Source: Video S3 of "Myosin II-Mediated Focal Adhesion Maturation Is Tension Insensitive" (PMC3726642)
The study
The authors vary myosin II activity in cultured U2OS human osteosarcoma cells with Y-27632, an inhibitor of Rho-kinase (ROCK), and measure focal adhesions, actin movement and the forces cells exert on their substrate.

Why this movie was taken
It is one of a series of live movies at different inhibitor doses (2, 5 and 10 µM); this one is 5 µM. Cells were incubated in the drug for 1 hour beforehand. The cell sits on a soft fibronectin-coated polyacrylamide gel (2.8 kPa) containing fluorescent beads, imaged by spinning-disk confocal at 37°C. Three panels show the same cell: left, actin (GFP-actin); middle, paxillin, a focal adhesion protein (mApple-paxillin); right, a heatmap of traction stress magnitude calculated from bead displacements, blue low to red high, colour bar in Pa. The printed clock is min:sec, from 00:00 to 25:00; 51 frames, so about 30 s apart. Scale bar 20 µm.

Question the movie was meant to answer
At this dose of inhibitor, how do actin, paxillin-marked adhesions and traction stress behave over time, and how do they relate to each other?

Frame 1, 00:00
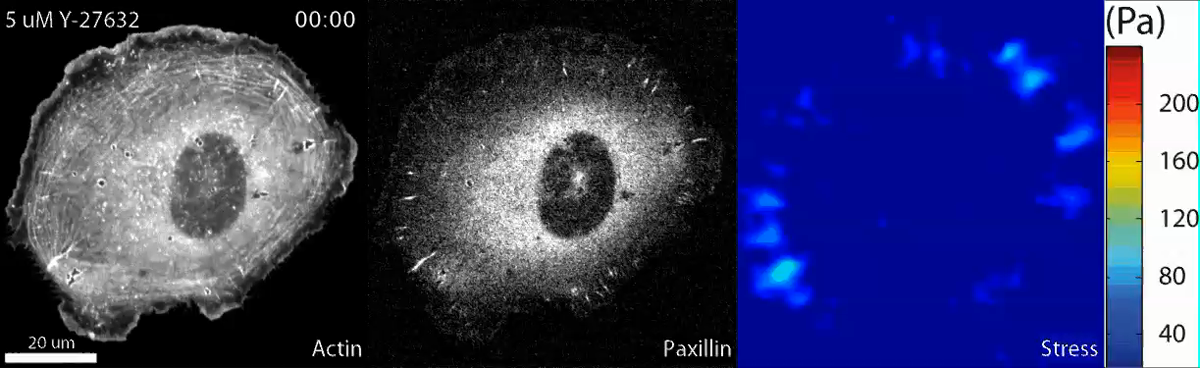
This U2OS cell pulls on its gel through a chain of parts. Myosin II slides actin filaments, and focal adhesions, marked here by paxillin, pass that tension through integrins to fibronectin. ROCK normally keeps myosin II active by phosphorylating its light chain, directly and by inhibiting myosin phosphatase. Y-27632 at 5 µM should therefore weaken contraction without necessarily abolishing it, and the movie asks whether adhesions and force transmission persist when the motor is turned down.

After an hour in drug, the cell is still well spread and polymerising actin at its margin, where GFP-actin forms a thin ruffled rim nearly all the way round. Behind the rim, fine actin arcs run parallel to the edge, and thick stress fibres crossing the cell body are largely missing, as expected for partial myosin inhibition. Paxillin marks small, mostly radial adhesions near the periphery; its haze around the nucleus is probably unbound protein in the thicker cytoplasm. Traction is weak but present, confined to peripheral patches mostly below about 80 Pa. One of the strongest lies near the longest adhesion, where a bright actin bundle ends, suggesting that residual myosin still pulls there. One frame cannot show whether this is steady or changing.

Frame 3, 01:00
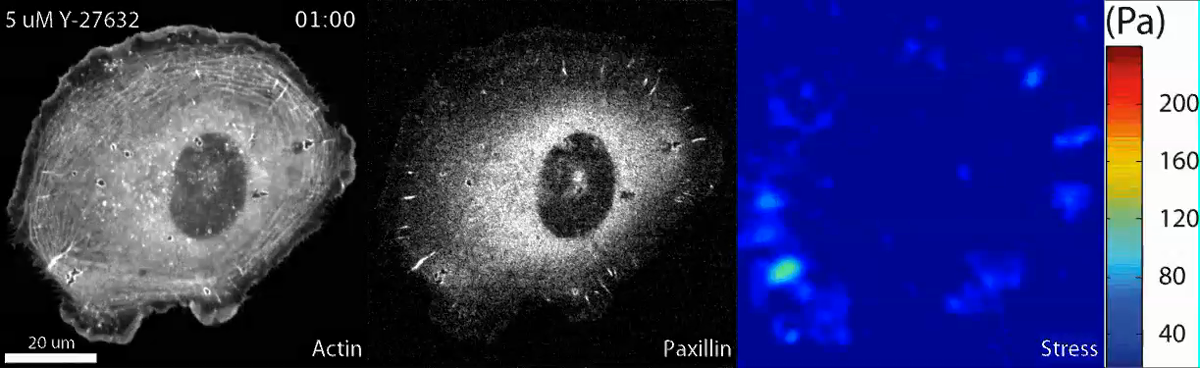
The adhesions hold their places over this minute while the load on them shifts, so paxillin content and traction are not locked together at this timescale. At the longest adhesion, where the actin bundle ends, stress rises from about 90 to roughly 120 Pa within the first 30 s and then holds. The patches along the opposite, upper margin weaken over both steps, yet the paxillin streaks there persist with little change in length. Actin tension may be redistributing between anchorage sites. The rise at the longest adhesion stands well clear of the background, but the weaker shifts do not: faint patches of up to about 50 Pa also come and go where there are no clear adhesions, even near the nucleus, and probably reflect bead-tracking noise.

The arcs and bundle keep their arrangement over this minute. The edge is less still: between the two lower lobes the actin-rimmed margin advances by about 2 µm, while the rest of the outline barely changes. The cell is therefore weakly tensed yet still polymerising enough actin to extend.

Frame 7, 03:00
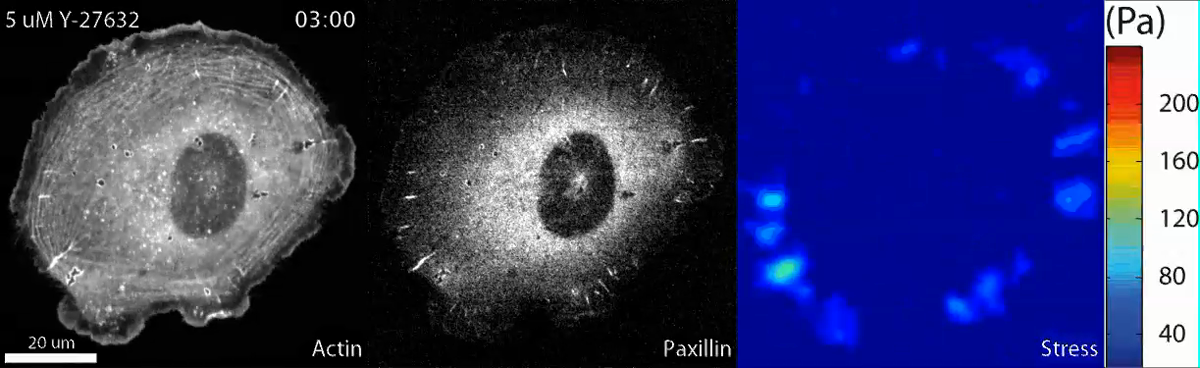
The cell holds low tension through a ring of peripheral adhesions while its actin keeps flowing inward. The arcs drift toward the nucleus at roughly 0.1 to 0.2 µm/min on several sides, whereas the dark debris specks stay put, so this is movement of the actin network and not of the cell or stage. Arcs in untreated U2OS cells also flow centripetally (PMC4714978). Here residual myosin II, polymerisation pushing from the edge, or both could drive it.

The adhesion at the end of the actin bundle keeps bearing about 110 to 120 Pa. Two neighbouring sites along the same margin load gradually, the stronger rising from roughly 70 to 87 Pa and the other from about 60 to 73 Pa, with little change in their short paxillin streaks. Tension probably rises through the actin already attached to them.

Most faint interior stress disappears by 02:30, which supports reading it as tracking noise. The lower margin keeps filling in between its lobes while the upper left margin begins to draw back, without an obvious change in traction at the established adhesions.

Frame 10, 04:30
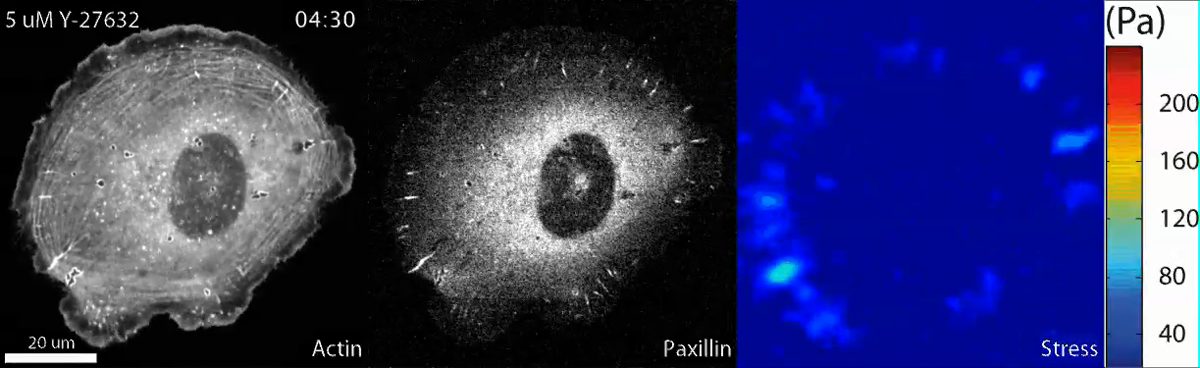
The adhesions along the most heavily loaded margin give up part of their tension while staying in place. The two sites beside the longest adhesion lose the load they had gained: the stronger falls from about 87 to 70 Pa, mostly by 04:00, the other from roughly 73 to 58 Pa. The longest adhesion holds near 110 Pa until 04:00, then drops to about 97 Pa in one step. Their paxillin streaks do not visibly shorten or disperse, so at this low tension a modest unloading does not dismantle an adhesion within 90 s.

The attached actin may be pulled less strongly, or the actin–integrin linkage may slip slightly; these panels cannot separate the two. The decline is not uniform, as one site on the opposite side ends at about 70 Pa, slightly above its starting load. However, faint scattered stress returns from 04:00, so small differences remain uncertain.

The arcs keep creeping inward at about 0.1 to 0.2 µm/min and the lower lobes keep spreading toward each other. Load can thus fall at adhesions while the actin behind them still flows.

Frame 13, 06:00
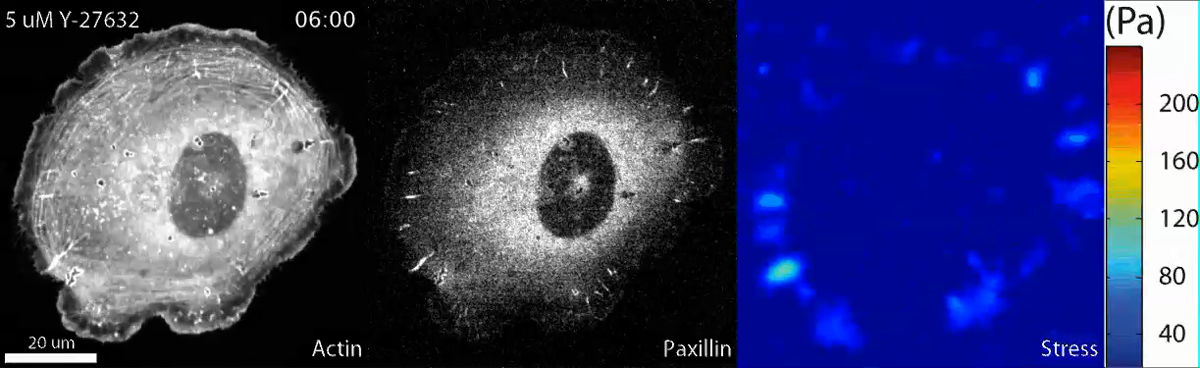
The longest adhesion takes its load back, so the earlier easing was a fluctuation and not the start of release. Stress where the actin bundle ends jumps from about 97 to roughly 135 Pa at 05:00, then settles near 117 Pa, while the paxillin streak keeps its length and place. The stronger neighbouring site peaks one frame later, from about 77 to 110 Pa at 05:30, and is back near 74 Pa by 06:00. Two adjacent anchors can therefore gain load in turn and lose it within 30 s, without visible adhesion growth. Uneven pulling by residual myosin on actin already anchored is one explanation; brief gains seen in single frames could also come from the force reconstruction.

The gain is local at first: weak patches further up the same margin fade by 05:30, while the right-hand site dips at 05:30 and fully recovers. Low, diffuse stress among the short adhesions by the lower right lobe widens by 06:00.

The actin panel brightens by about a quarter everywhere at 06:00, nucleus and rim included, while paxillin does not. This is an exposure or display change, not new actin or contraction.

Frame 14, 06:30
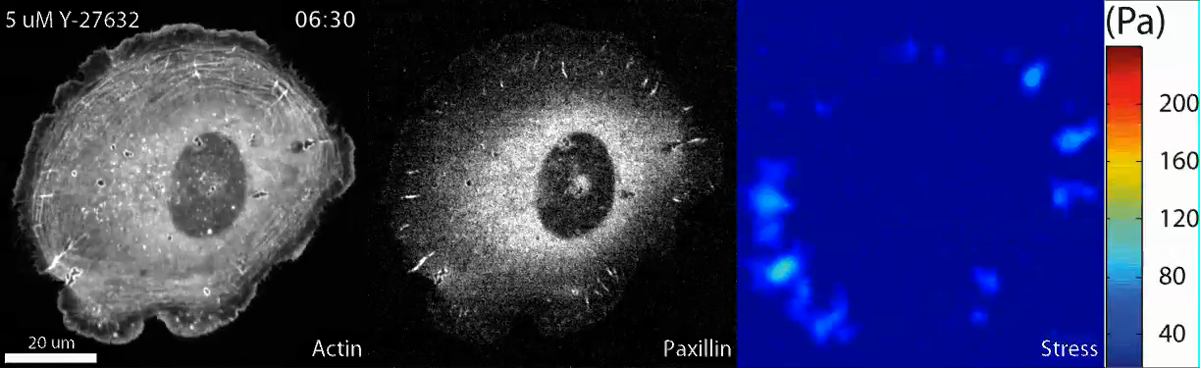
The cell keeps its total pull low and spread over the same anchorage ring, with only small shifts between sites. Along the most loaded margin, the longest adhesion stays near 110 Pa, while the stronger neighbouring site holds at about 75 to 80 Pa and its stress patch widens. The paxillin streaks there do not lengthen or multiply, so the wider patch need not mean new adhesions; adjacent anchored actin may be slightly more tensed, or the stress map may simply be resolving the same forces differently.

The diffuse stress by the lower right lobe shrinks to two weak spots although its short adhesions remain, so its widening at 06:00 was transient and probably mostly noise.

Away from the loaded sites, the lower right margin starts to bulge outward, the first sign of a new protrusion there. Actin brightness drops back by the same fraction in nucleus, cytoplasm and rim, which confirms that the 06:00 rise was an imaging change and not a build-up of actin.

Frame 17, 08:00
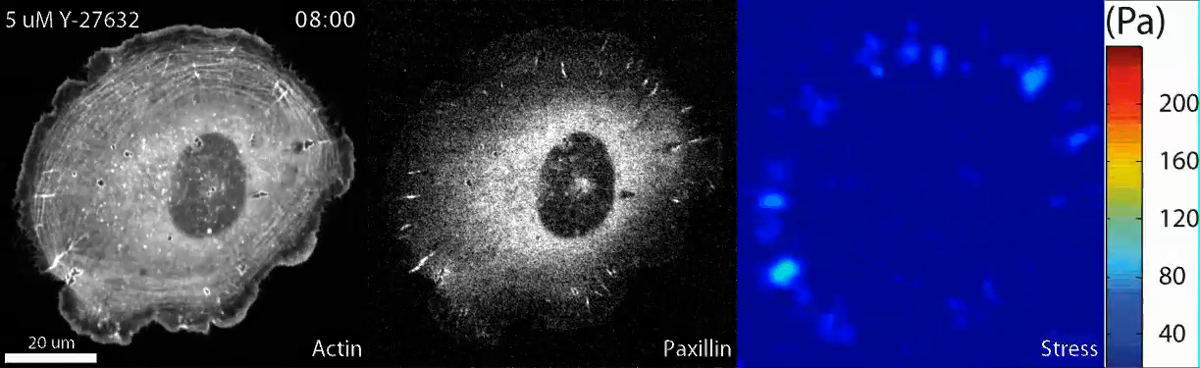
The cell's pull drops and stays down. Stress above background, summed over the cell, falls by more than a third between 06:30 and 07:00 and is about half its former level by 08:00. The loss is widest on the right side, where one weak patch of about 65 Pa nearly vanishes by 07:00 and its neighbour eases from about 75 to 60 Pa. The longest adhesion slips from about 110 to 90 Pa at 07:30 and regains 97 Pa; the stronger site beside it reaches about 85 Pa, then falls to about 70 Pa. The paxillin streaks remain, so the anchors survive the unloading. Weaker contraction or poorer coupling of flowing actin to the adhesions could explain it; nothing here separates them.

Meanwhile the lower right margin pushes out an actin-rimmed lobe, advancing about 2 µm by 08:00, and traction beneath it does not rise. Actin polymerisation, probably branched, can apparently extend the edge here without added pull. The arcs behind keep flowing inward at about 0.15 to 0.2 µm/min.

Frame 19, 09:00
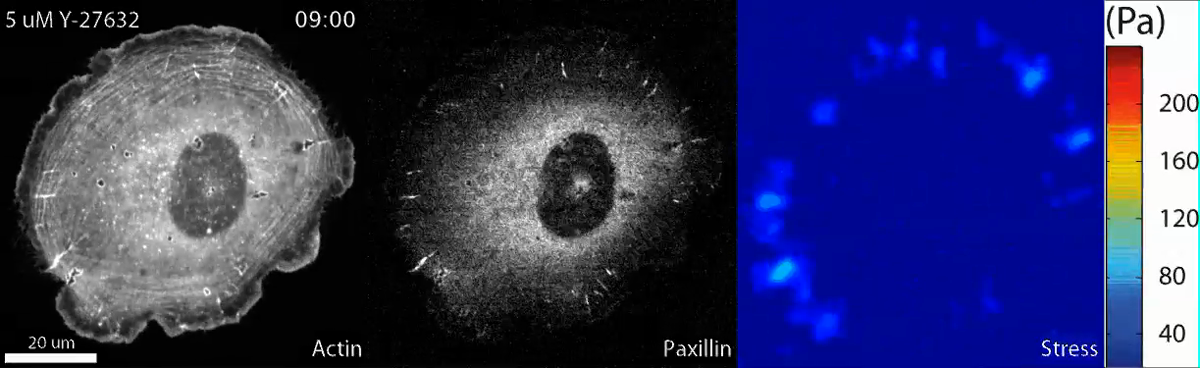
The cell's anchorage ring trades small amounts of load while the adhesions themselves stay put. The longest adhesion eases from about 97 to roughly 82 Pa, all in the last 30 s, its lowest level so far. Its paxillin streak and actin bundle remain at full length, so more than a minute of reduced tension has not dismantled them. Meanwhile the right-hand site rises from about 60 to 68 Pa by 09:00, and weak stress near the lower left lobe strengthens slightly, so the summed pull recovers a little without regaining its early level. Tension may be shared slightly differently from site to site, although the broader patches could partly be noise in the force reconstruction.

The whole paxillin panel dims by about a fifth at 09:00 while the peripheral streaks do not grow. This is an image-brightness change, not recruitment of cytoplasmic paxillin into adhesions.

The lobe at the lower right margin keeps advancing, by about another 1 µm, still without clear traction of its own, while the arcs behind it drift inward.

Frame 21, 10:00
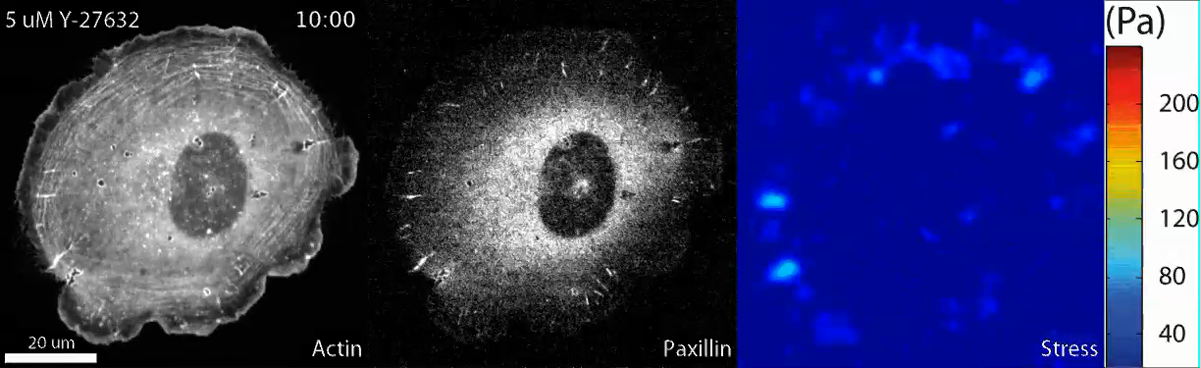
The cell refocuses its pull on two established adhesions of the most loaded margin, while tension at several weaker sites slackens. The longest adhesion stops easing, its stress tightening into a compact spot of roughly 80 to 85 Pa. Its stronger neighbour climbs steadily from about 70 to 88 Pa. Both paxillin streaks keep their place, so actin already anchored there is probably being re-tensed.

The right-hand site beside the small lobe falls stepwise from about 68 to 53 Pa, although a thin paxillin streak persists nearby. Stress near the lower left lobe also fades, so its strengthening at 09:00 was brief. Stress along the upper margin broadens, but new weak spots around the nucleus at 10:00 match no adhesions, so part of it may be noise.

Paxillin brightness returns across the whole panel by 09:30 without loss from the streaks, supporting an imaging cause for its dimming. The arcs keep moving inward, more slowly at the upper margin, about 0.1 µm/min, and the lower right lobe now stands 4 to 5 µm beyond the starting outline.

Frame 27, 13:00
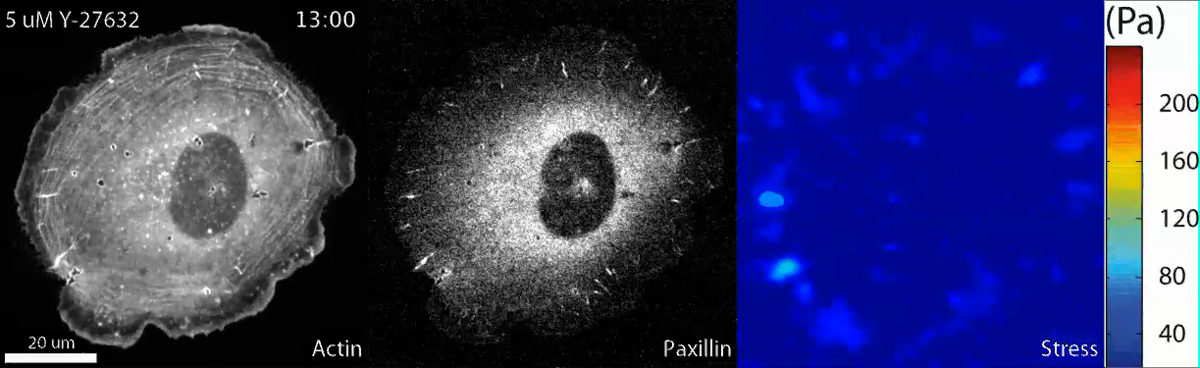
The cell's two strongest neighbouring adhesions start to diverge. The longest streak begins to shorten from its outer end, by roughly half a micrometre, and loses about a tenth of its paxillin, while paxillin at its neighbour rises by about a third. Overall haze does not change, so bleaching or focus is unlikely. Their loads do not follow: the longest stays near 82 to 86 Pa, and the neighbour dips from about 88 to 60 Pa at 12:00, then regains roughly 74 Pa. Adhesion size and momentary tension are thus loosely linked here.

Elsewhere the cell slackens late. Stress along the upper margin holds until about 11:30, thins at 12:00 and is near background by 13:00, and the upper right site eases from about 70 to 55 Pa after 12:00, while paxillin streaks remain. Faint interior spots appear at 12:30, so noise may add to this.

The lower right protrusion spreads along the margin, advancing a further 3 µm there, while the upper left edge draws back about 2 µm. The arcs continue inward at about 0.1 to 0.15 µm/min.

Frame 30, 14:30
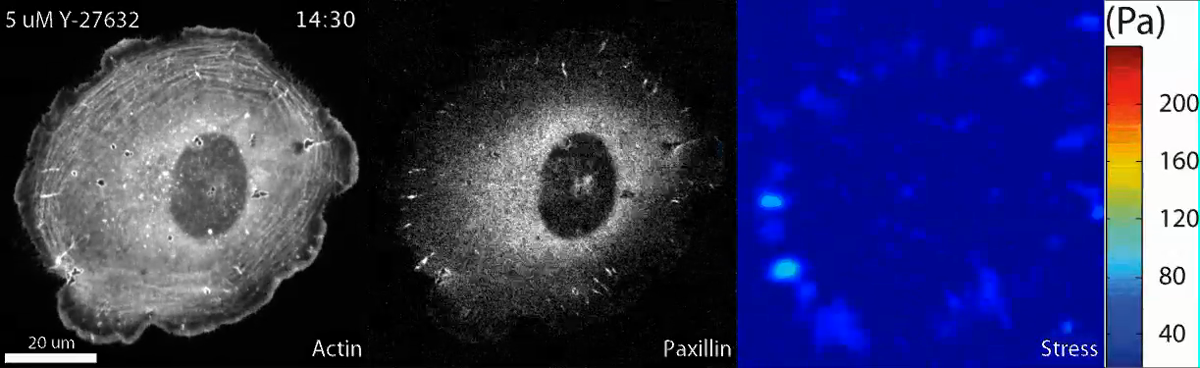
The cell still pulls weakly through the same anchorage ring, and the slackening along its upper side comes and goes. By 13:30 stress returns along the upper margin, joining into a weak arc at 14:00, and rises to about 60 to 65 Pa beside the small lobe on the right-hand side. Both have largely faded by 14:30, while the short paxillin streaks there change little. The summed pull hardly changes over this interval, so load is being redistributed in the map more than gained or lost.

At 14:30 weak spots reappear around the nucleus, and others lie beyond the cell edge, where it cannot pull. Noise can thus match the weaker sites, including the renewed stress near the lower right lobe, and the fading in that frame is itself doubtful.

The two best-coupled adhesions stand above it: the longest stays near 85 Pa, and its neighbour dips to about 67 before regaining 80 Pa. The actin bundle stays anchored at the longest adhesion while the arcs drift slowly inward, so load is held on a scaffold that is itself moving.

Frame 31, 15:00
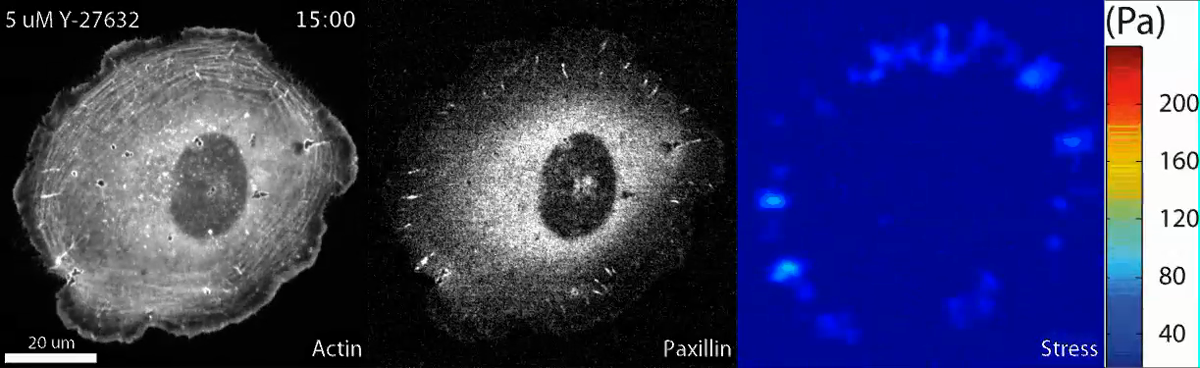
The cell is pulling weakly most of the way round its anchorage ring, and this frame shows that more clearly than the last. Stress returns along the upper margin and at the opposite upper sites, to roughly 55 to 65 Pa, while the spots around the nucleus and beyond the cell edge almost vanish. What remains follows the band of short paxillin streaks, so at least part of this weak traction is probably real force through small adhesions. Its absence at 14:30 may owe more to a noisy reconstruction than to 30 s of true unloading.

The two best-coupled adhesions do not change: the longest stays near 85 Pa and its neighbour near 80 Pa, which makes a cell-wide change in contraction unlikely. No streak visibly grows, and the arcs and bundle persist, so the wider traction needs no new adhesions or stress fibres. Paxillin brightens back over the whole panel, streaks included, which again is an image-brightness change.

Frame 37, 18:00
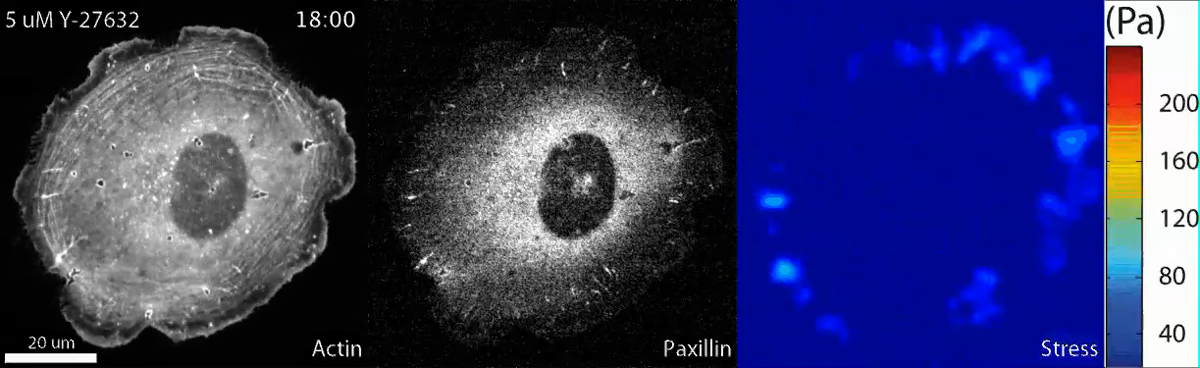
The cell spreads a new lamella along its upper right margin, advancing about 2 µm by 18:00, and the pull on that side rises with it. Beside the lobe there, stress goes from about 60 to 70 Pa at 15:30 and 16:30, falls back near 60 at 17:00 and reaches about 73 Pa at 18:00, and the patch widens. Existing adhesions behind the new edge may take load as flowing actin engages them, since the thin streak nearby does not brighten. Stress along the upper margin and lower right lobe rises and falls at the same frames, with a sharp dip at 17:00, so part of the variation is probably measurement.

The longest adhesion slips from about 84 to 69 Pa at 17:00 and regains 82 Pa; its neighbour stays between 73 and 82 Pa. The longest streak is now more than 1 µm shorter at its outer end than at the start and holds about 15% less paxillin, yet bears nearly the same load as at 10:00.

The interior stays almost clear, the arcs keep drifting inward at about 0.1 µm/min, and no thick stress fibres form.

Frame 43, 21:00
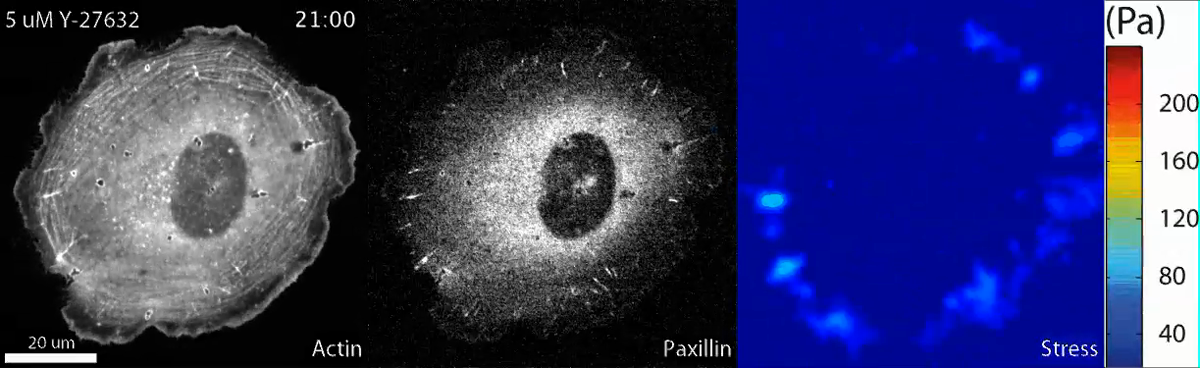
The cell completes its upper right lamella by about 19:30, and traction beside it peaks near 80 Pa at 19:00, then eases to about 64 Pa as the edge stops advancing. The weak pull then weights the lower side more. Among the short adhesions near the lower right lobe, stress shrinks at 18:30, widens over the next two minutes, then strengthens to about 65 Pa at 21:00. The lower left lobe, which rises and falls over this interval, reaches about 70 Pa at 21:00, while upper-margin stress fades.

The short paxillin streaks near the lower right lobe do not clearly lengthen between these frames, so actin already attached there is probably being tensed. Because opposite margins pull inward against each other, a small residual drift in bead alignment could also raise one side and lower the other, and the sharpest step is a single frame.

The longest adhesion stays near 80 Pa, while its neighbour settles near 85 Pa, so the two are now similar. The arcs still move inward but at the upper margin have slowed to about 0.05 µm/min, and no new stress fibres form.

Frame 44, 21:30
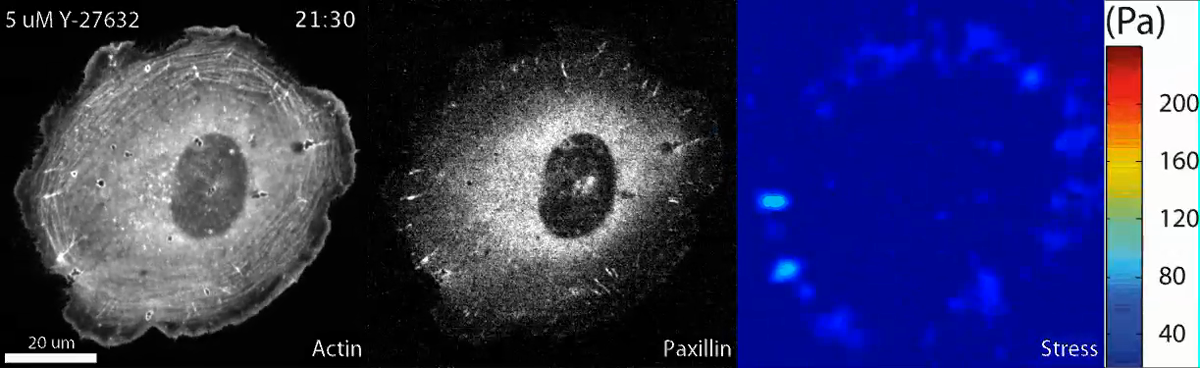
Most of the cell's weaker sites lose measured load together. Within 30 s, stress among the short adhesions near the lower right lobe falls from about 65 to 50 Pa, the lower left lobe from about 70 to 50 Pa and the right-hand site from about 64 to 50 Pa, so the summed pull halves. Only a faint arc along the upper margin returns. The paxillin streaks in these regions keep their place and length, so no adhesion needs to have been lost. A shift of pull across the cell would raise one side as another fell by as much; this pattern fits a common cause better, either a brief cell-wide slackening or a change in the force reconstruction. Faint spots inside the ring, away from adhesions, also reappear, which points to more noise.

The two best-coupled adhesions stand apart. The longest stays near 84 Pa and its neighbour near 85 Pa, with the actin bundle and arcs unchanged over this interval, which argues against a general loss of contraction.

